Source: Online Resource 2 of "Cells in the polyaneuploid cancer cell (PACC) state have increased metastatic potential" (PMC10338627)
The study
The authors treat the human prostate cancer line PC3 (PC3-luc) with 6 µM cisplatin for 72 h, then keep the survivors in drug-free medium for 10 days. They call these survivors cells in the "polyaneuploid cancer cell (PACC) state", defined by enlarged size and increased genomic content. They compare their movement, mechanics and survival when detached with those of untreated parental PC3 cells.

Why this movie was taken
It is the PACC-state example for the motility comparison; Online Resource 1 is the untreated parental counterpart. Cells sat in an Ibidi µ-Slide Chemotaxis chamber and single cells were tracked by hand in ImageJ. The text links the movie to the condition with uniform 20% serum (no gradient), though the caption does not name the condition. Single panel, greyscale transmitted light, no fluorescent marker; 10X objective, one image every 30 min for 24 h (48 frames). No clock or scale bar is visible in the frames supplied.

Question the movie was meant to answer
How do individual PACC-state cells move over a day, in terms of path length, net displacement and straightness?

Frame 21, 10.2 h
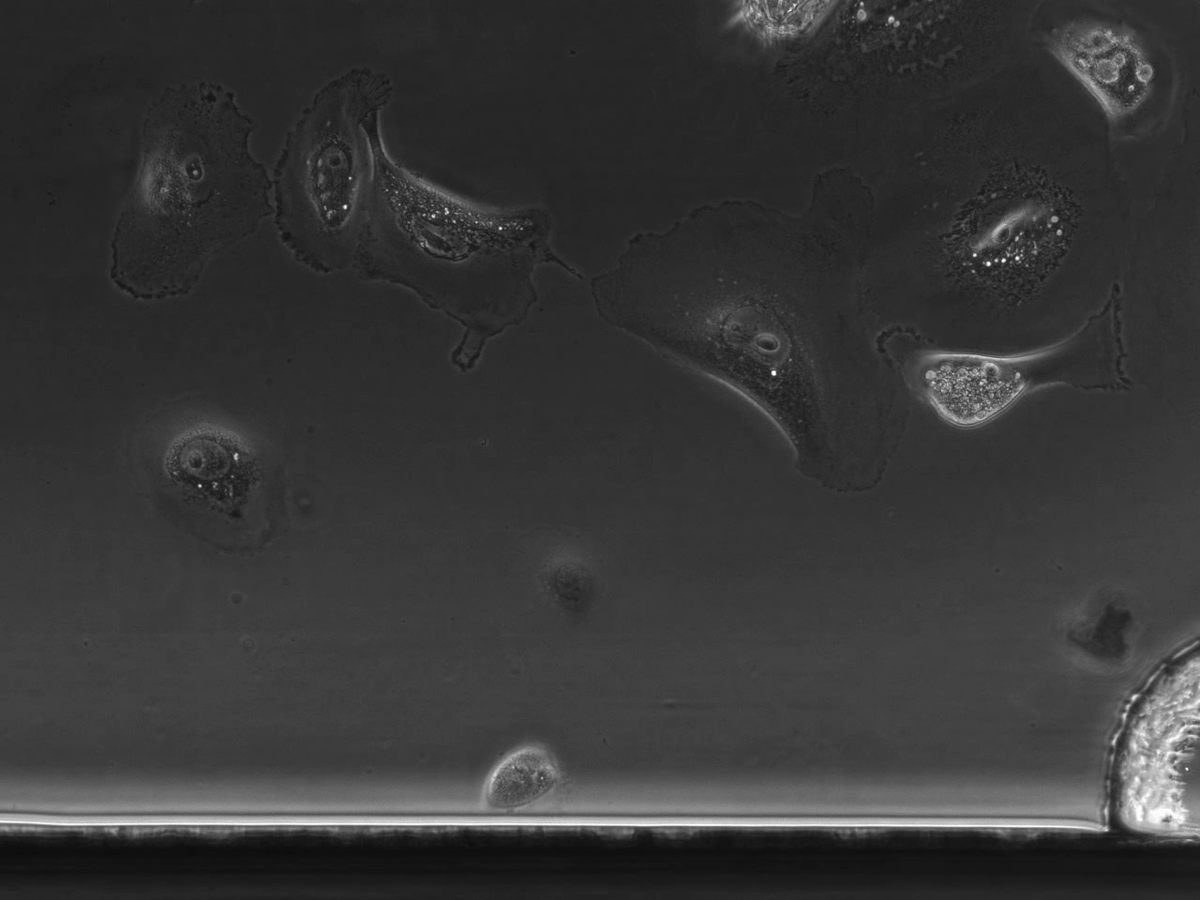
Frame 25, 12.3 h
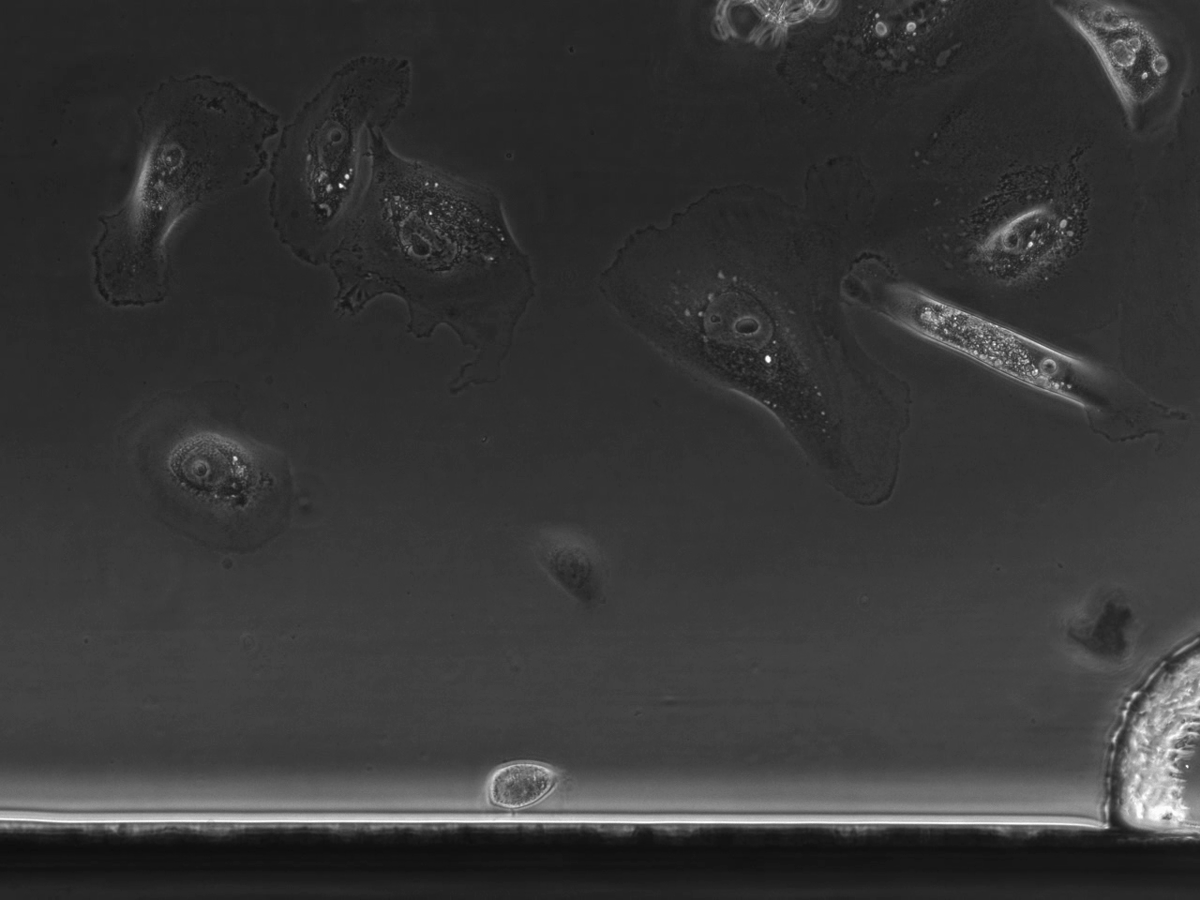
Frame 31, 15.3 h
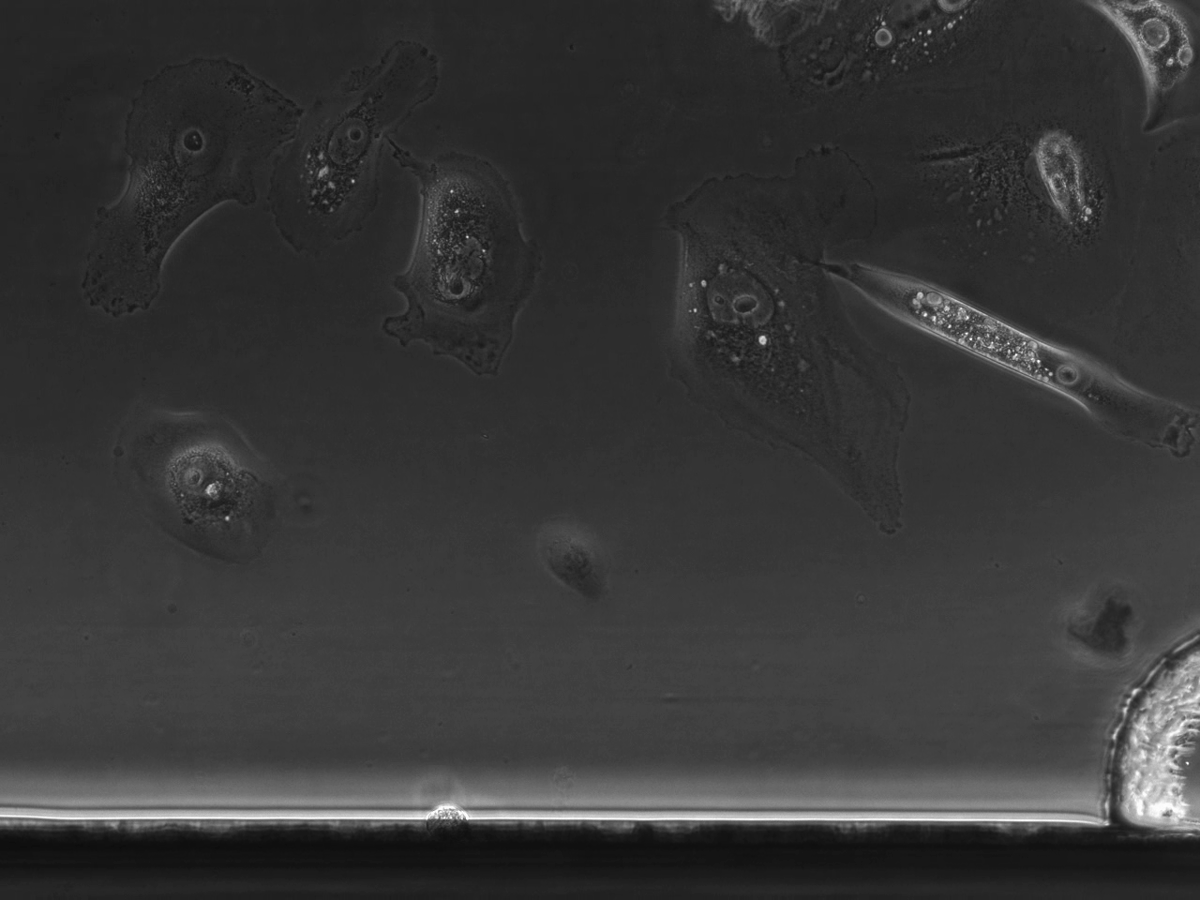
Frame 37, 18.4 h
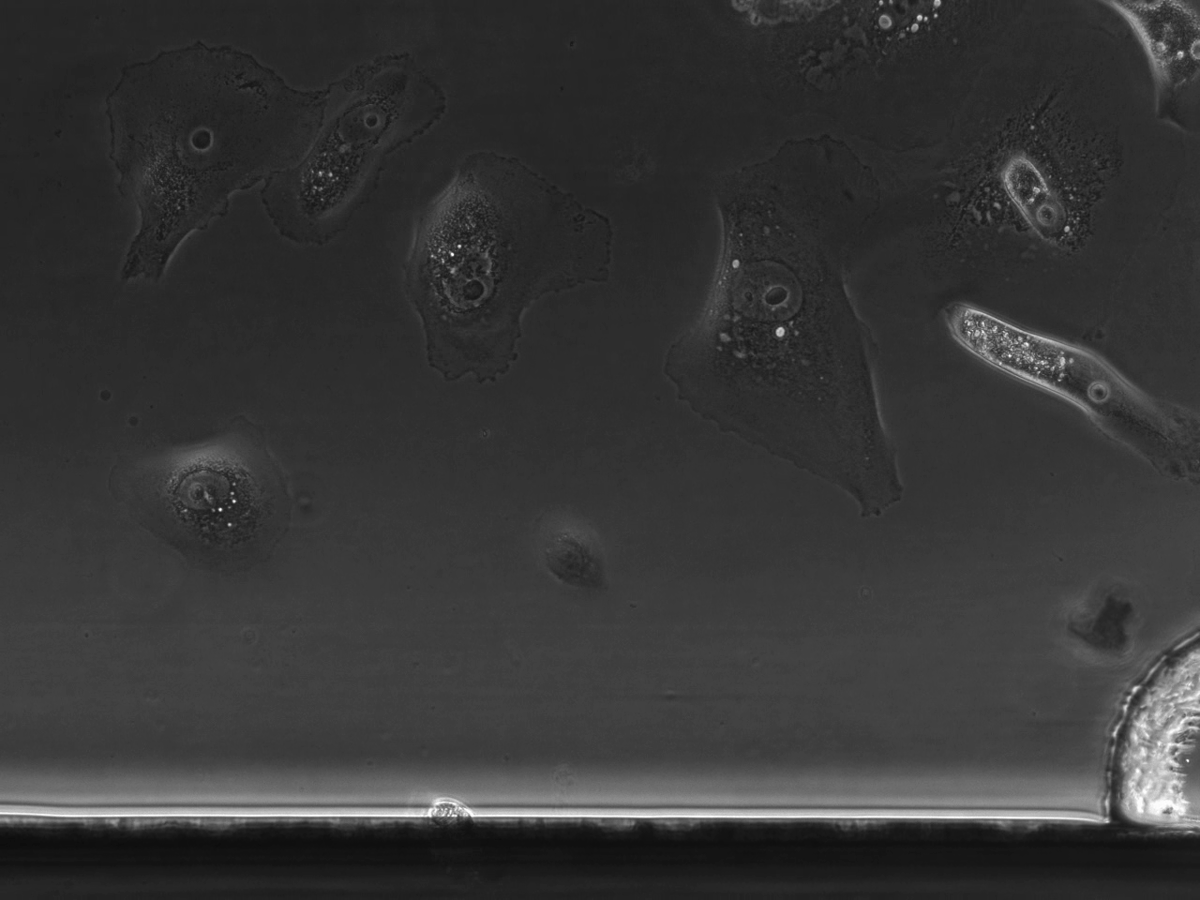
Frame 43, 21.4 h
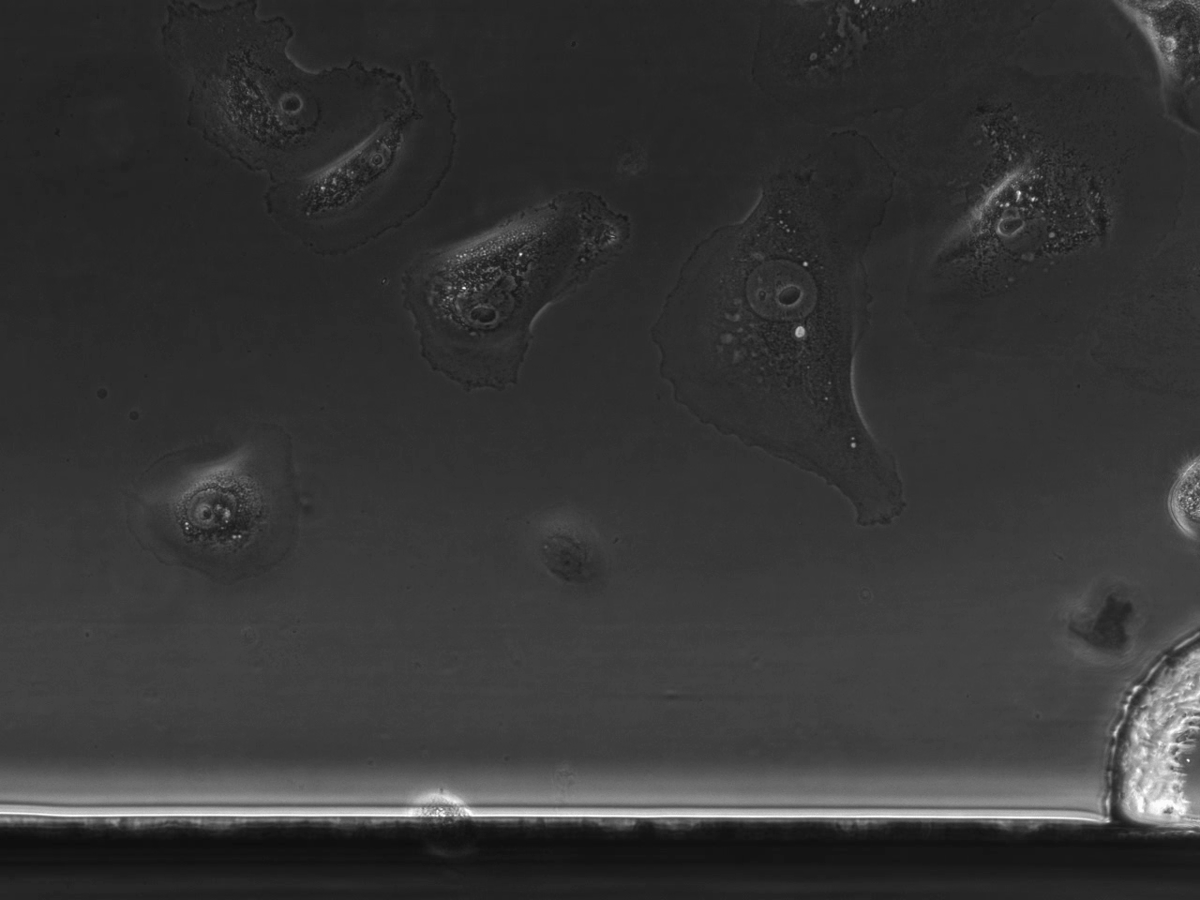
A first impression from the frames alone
A thick nuclear body moves independently of its cell's granule field, and a separate ring briefly appears on the other side of the granules. Seen: the rounded, bright-rimmed body leaves most granules behind at 12.8 to 15.3 h, returns among them by 18.4 h and flattens by 20.4 h. At 14.3 h a distinct ring lies on the opposite side of the granules from the body and is unclear in neighbouring frames. My notes favoured one cell with a squeezed nucleus and did not account for this ring. Inference: it could be a vacuole, a micronucleus or second nucleus, or evidence of two overlapping or nested cells (cell-in-cell). A transient second nucleus-like body would reopen the one-cell reading.

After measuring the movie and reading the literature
Probably a brief fold, not a second nucleus
In one drug-surviving giant prostate cancer cell, a ring seen in a single frame is better read as one momentary shape of a ridge in the cell's thin outer sheet than as a second nucleus, although no DNA or membrane label exists to prove it.

What cannot be tested comes first. This movie has no DNA or membrane label, no depth and one frame per 30 min, so neither the ring's contents nor its cause can be settled. Everything below concerns one cell.

The first reader asked whether a large cisplatin-surviving PC3 cell hides a second nucleus or cell, because a bright-rimmed body wanders from its granules and a ring appears on their far side.

The ring is real but brief: complete in 1 of 13 frames (frame 29), about 40 px across, dark granular centre, rim about 15 grey levels above background where an empty patch varies by under 2. It is no drift jump. It does not come from nowhere. A phase-dark streak lengthens at that place over frames 24-28, is replaced by the ring in 29 and a dark blob in 30, and is a streak again in 31-34. Mean darkness is similar over 28-31 and the centre moves 15 px or less per frame. A bright granule by the streak is next on the ring wall. A ridge of thin cytoplasm caught in a rounded shape fits this better than a nucleus. Against it, integrated darkness falls 43% from frame 28 to 29, and a simple detector scores frames 29 and 30 alike.

The same cell offers a loose analogue. A dark streak grows in frames 9-12 and a bright-rimmed granular mound stands there by 15, the bright area rising from 0 to 2451 px. It is far brighter than the ring. In all, 2 of at least 4 streaks noticed led to a rimmed shape; at least 2 did not.

The body is not simply the nucleus. In 9 of 9 frames 9-17 one nucleus with one nucleolus is visible, and in 6 of them the rimmed body lies beside it, holding granules but no nucleus. In frames 26-28, by contrast, body and nucleolus travel together, 7-10 px apart. The excursion from the granule field, 54-72 px in frames 24-33 then 22-26 px in 35-39, is confirmed with an approximate mask. One nucleolus is seen again in 39-48. In frames 29-35 it cannot be traced, so a second nucleus or nested cell is unlikely, not excluded.

Dorsal ruffling is a fair mechanism, but its known phase-contrast front is dark (PMC5481797), unlike this bright rim. No similar event was noticed in 0 of 3 other movies, sampled by eye, which does not prove absence. All six figures were viewed; none shows it, and the text names ruffling and contraction only generally. I rate it ordinary: chiefly a warning against counting nuclei in single phase-contrast frames.

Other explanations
Circular dorsal ruffle or macropinocytic cup: about 0.35, a mechanism overlapping the best explanation. For: streaks like linear ruffles, transient ring. Against: in 10X phase contrast the ruffle front is a DARK ring (PMC5481797); here the rim is bright. Test needed: actin label, frames every minute or less.

Vacuole: about 0.07. For: a rounded outline for one frame. Against: a vesicle in this cell is phase-bright (+15 at centre, frame 15) and the ring centre is dark.

Floating debris or out-of-focus object that happened to cross the streak: about 0.07. For: only one frame. Against: in focus, granular, dark structure there before and after.

Micronucleus or second nucleus: about 0.05. For: nuclear-like outline, and the main nucleolus is not traceable in 29-35. Against: no nucleolus, one frame, a 7-12 px wide ridge before and after. Test needed: DNA label.

Overlapping or nested cell: about 0.07. For: closed bright rim moving within the cell. Against: when beside the nucleus (6 of 9 frames 9-17) the body shows granules but no nucleus of its own; it opens out by 40-43. Test needed: two-colour membrane label with depth.

Drift or encoding artefact: below 0.02.

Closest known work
Nearest: PMC5481797 (opened in passages): circular dorsal ruffles, ring-shaped dorsal undulations that expand, contract and collapse, seen at 10X phase contrast. Same: transient ring on a spread cell. Differs: dark front with actin evidence there; bright rim, dark interior, no label here. What is left as new: only one unlabelled example in a PACC-state PC3 cell.

PMC10338627 (source, opened in passages): same cells; ruffling and contraction named only in general.

PMC6085392 (opened in passages): giant breast cancer cells with altered actin, RhoA-ROCK1-dependent stiffness, slow persistent migration; no such rings in the passages read.

PMC9957731 (opened in passages): labelled giant cells in ovarian cancer organoids with entosis, micronuclei and intracellular cells, the kind of case the first reader suggested; here no second nucleus or membrane is seen.

PMC11507850 (abstract only, not opened): review of linear and circular ruffles.

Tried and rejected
A movie-wide dark-centre/bright-rim detector (a check returned no output; a check rerun) scored frame 29 at 3.10 and frame 30 at 3.12, while top hits of about 14-21 lay on the chamber corner, cell rims and channel walls. It cannot test uniqueness or absence. Rim completeness peaks at frame 29 but is not specific after it. Automatic body segmentation merges with the nuclear halo in frames 5-17, so separation there rests on eye inspection of a check. Conservation of integrated darkness through the streak-ring-streak change was checked and failed from 28 to 29. No pixel size is used because none is given. No systematic streak count was made in other cells.

